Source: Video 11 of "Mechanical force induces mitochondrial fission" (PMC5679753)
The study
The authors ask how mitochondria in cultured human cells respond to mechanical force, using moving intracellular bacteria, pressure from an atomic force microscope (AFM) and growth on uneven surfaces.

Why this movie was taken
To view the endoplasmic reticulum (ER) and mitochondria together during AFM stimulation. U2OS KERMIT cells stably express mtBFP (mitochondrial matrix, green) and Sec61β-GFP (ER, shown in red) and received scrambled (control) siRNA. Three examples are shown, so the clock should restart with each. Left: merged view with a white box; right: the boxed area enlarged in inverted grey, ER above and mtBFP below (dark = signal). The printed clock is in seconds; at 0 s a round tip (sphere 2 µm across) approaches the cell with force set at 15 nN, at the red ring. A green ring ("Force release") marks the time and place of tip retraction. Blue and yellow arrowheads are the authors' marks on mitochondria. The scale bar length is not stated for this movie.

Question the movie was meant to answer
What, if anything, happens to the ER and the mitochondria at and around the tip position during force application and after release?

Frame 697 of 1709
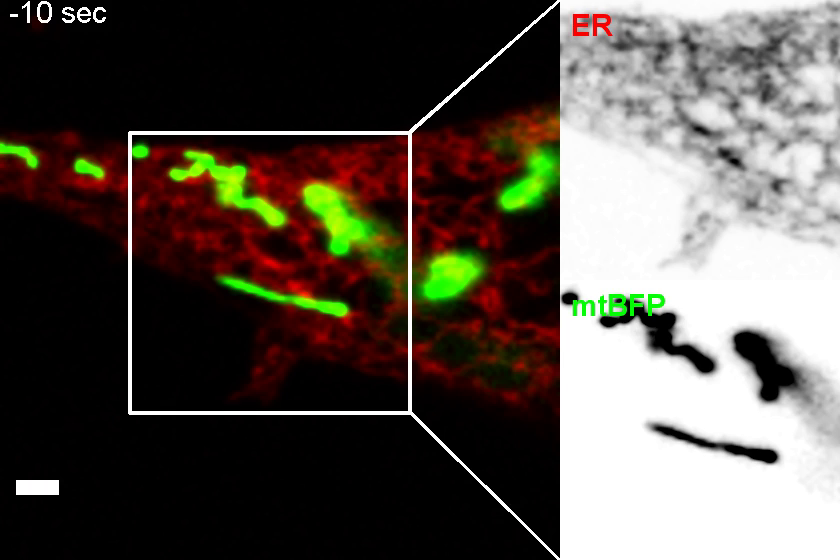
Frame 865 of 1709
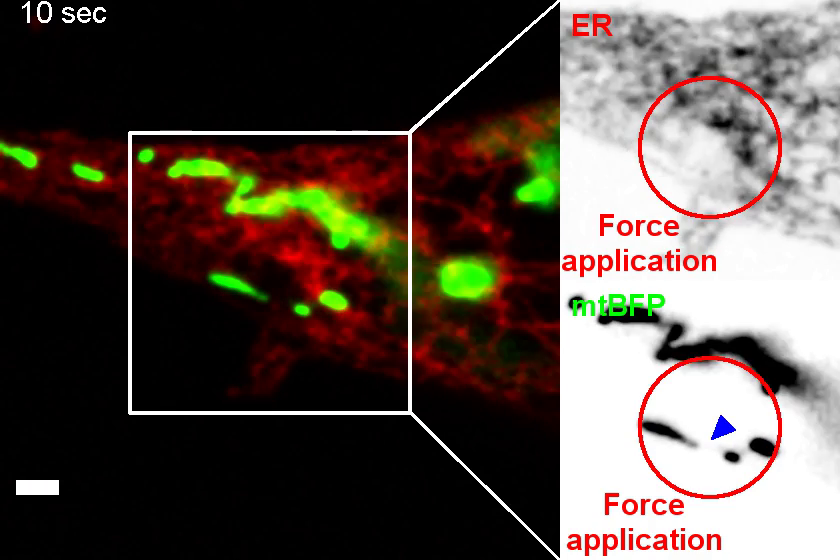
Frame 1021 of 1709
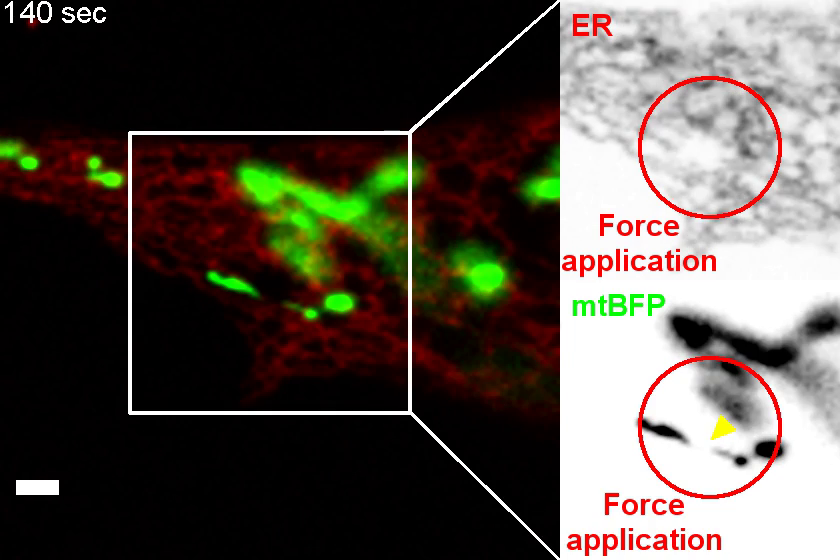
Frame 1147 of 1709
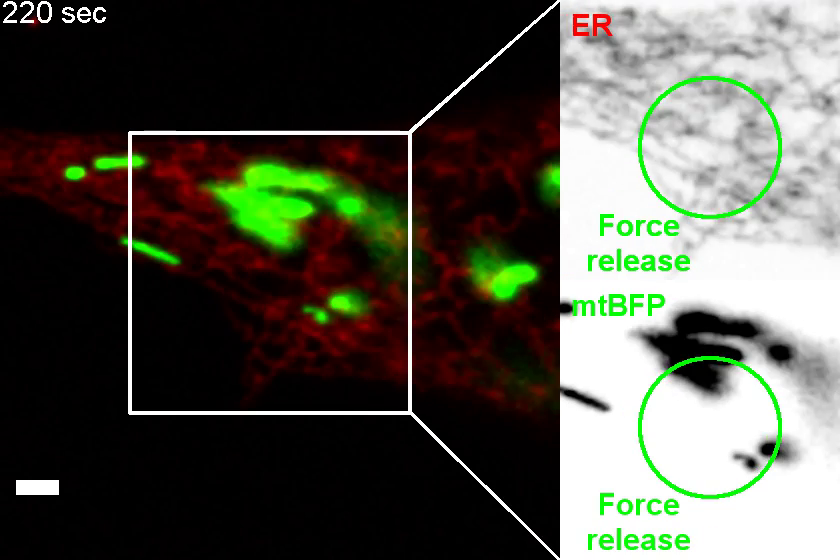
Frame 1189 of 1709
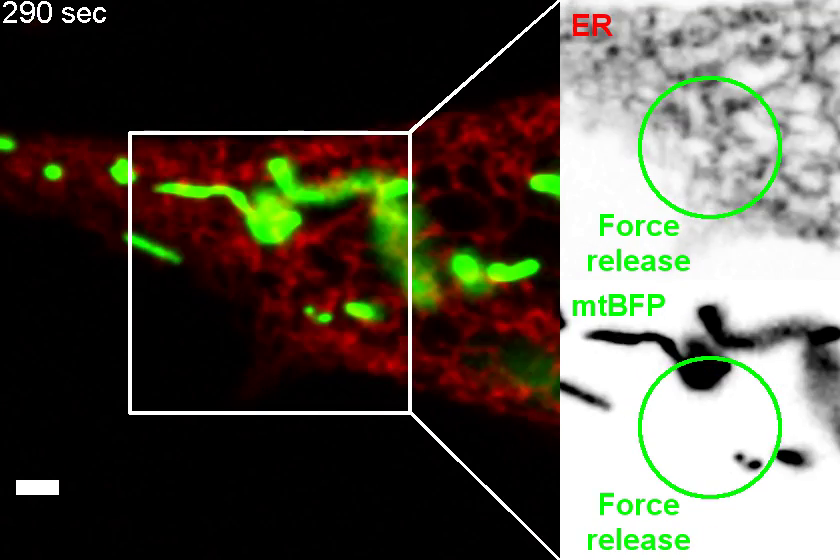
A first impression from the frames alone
A faint matrix thread becomes visible in the neck during sustained force, then is lost. Seen: the tubule is continuous at −10 s. At 0–10 s its middle has no visible matrix. From about 70 s to 130 s a barely detectable thread projects from the bead across the gap, and at 140 s it no longer spans it. Inference: contact may squeeze the neck nearly empty without cutting it, matrix may then seep back into a still-open tube, and closure or scission would come later. If so, early mechanical constriction is reversible in part and commitment to division is a separate step. A focus shift around 60 s could also have revealed a thread that was there all along.

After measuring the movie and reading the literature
Pinched mitochondrion stays faintly linked before splitting
When a probe squeezes this mitochondrion its middle looks empty at once, but very faint signal still lies between the two sides until the split; the thread that later 'appears' coincides with a focus change, and real refilling under force before division was clear in only 1 of 12 dividing examples examined.

The decisive tests could not be run: no z-stack, outer-membrane label, bleaching or force trace exists for this cell. Continuity and cause therefore stay inferred.

When the AFM bead touches the cell in Example 2, a continuous tubule becomes a tapered piece, a dark gap and a bead within one 10 s exposure. The first reader saw a faint matrix thread enter the gap from about 70 s. That is real: it is in both the grey zoom and the unmarked merge, over several exposures, though its brightness fluctuates.

Three details change its meaning. First, the gap does not close. As the thread extends left, the opposite end recedes; width is 26 px at 0 s and 23 px at 130 s, while the centre moves about 12 px. Second, the gap was not wholly empty earlier. Mean on-axis signal exceeds off-axis controls and free-end falloff from 0 to 130 s and vanishes at 140 s, though the gap is about as wide. Against this, the weakest stretch is at noise at every exposure before 70 s, so an early cut remains possible (about 25%). Third, the thread is not lost at 140 s: it remains at 150 s and is drawn into the bead by 160 s, when the pieces part.

Timing is confounded. ER sharpness more than doubles and ER brightness drops between 50 and 70 s, as the thread emerges. I favour a neck thinned but not cut, revealed mostly by a focal shift and a sliding gap. Refilling is not shown here.

Elsewhere, refilling under force before fission was clear in 1 of 12 dividing examples: a Video 16 neck (cytochalasin D) falls from 255 to 17 at contact, rises to 218 at 50 s, then falls to 65 and 6 at the authors' fission mark, with steady sharpness. Two more Video 16 cases are ambiguous. Video 11 Examples 1 and 3, the two Video 6 examples viewed and the other four Video 16 examples show no clear case. One of two DRP1-depleted Video 8 mitochondria partly refills under force without dividing, not steadily. Tip creep could explain all of it.

Figure 4A shows this cell's thread at 120 s as thinned, not yet divided, and the paper reports connected, recovering mitochondria without DRP1. Reversible matrix constriction before division is known (PMC5472732). What remains new is one example of refilling under held compression, a weak lead.

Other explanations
1. True matrix backflow in Example 2 (about 25%). For: thread grows over 70-130 s. Against: gap width hardly falls, left side loses signal as the right gains, onset matches the focus step.
2. Already cut at 0 s, with the thread a retraction tail or outgrowth (about 25%). For: weakest stretch at noise before 70 s. Against: mean bridge signal exceeds off-path and free-end controls until 130 s; ends move apart only at 150-160 s.
3. Haze from the out-of-focus mitochondrion arriving at 60-70 s (under 10%). Against: thread is narrow, lies on the old axis and persists at 140-150 s.
4. Tip creep, drift or force loss. Untested in every movie: no force trace, and the printed ring is fixed. It fits both the moving gap here and the refilling in Video 16.
5. Compression or display clipping. The grey zoom is clipped, but the merge shows the same thread; the fainter bridge is less secure.

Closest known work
Nearest opened besides the source: PMC5472732 (passages): spontaneous, repetitive, reversible constriction of the matrix compartment, associated with later division. Same: matrix constriction is reversible before division. Differs: spontaneous and calcium/potassium driven, mainly neurons, no applied pressure.
PMC5679753 (source, passages): thinned necks, connection kept without DRP1, recovery after release. Differs: does not describe refilling under sustained force before fission.
PMC10998583 (passages): tensile force pulls thin, sometimes matrix-excluded tubules that divide or retract. Differs: pulling, not compression.
PMC6286342 (abstract opening only) and PMC11617631 (abstract opening only): constriction/scission background.
What is left as new: only that a compressed neck may refill while the force is nominally held and then divide, in 1 clear of 12 examples.

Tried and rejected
Haze as the thread: rejected by shape and persistence. Arrowhead overlay or clipped display: rejected using the merge. Spread from the two bright ends as the bridge signal: tested against free ends and the 140 s gap, insufficient. Gap being filled: rejected, width roughly constant. Thread lost at 140 s: rejected. Video 16 frames 4042-4393: not counted, the traced path switches between two overlapping tubules. Video 16 frames 4645-4861: neck looks beaded, then defocused, then continuous, then cut; not counted because of the focus change, and not measured.

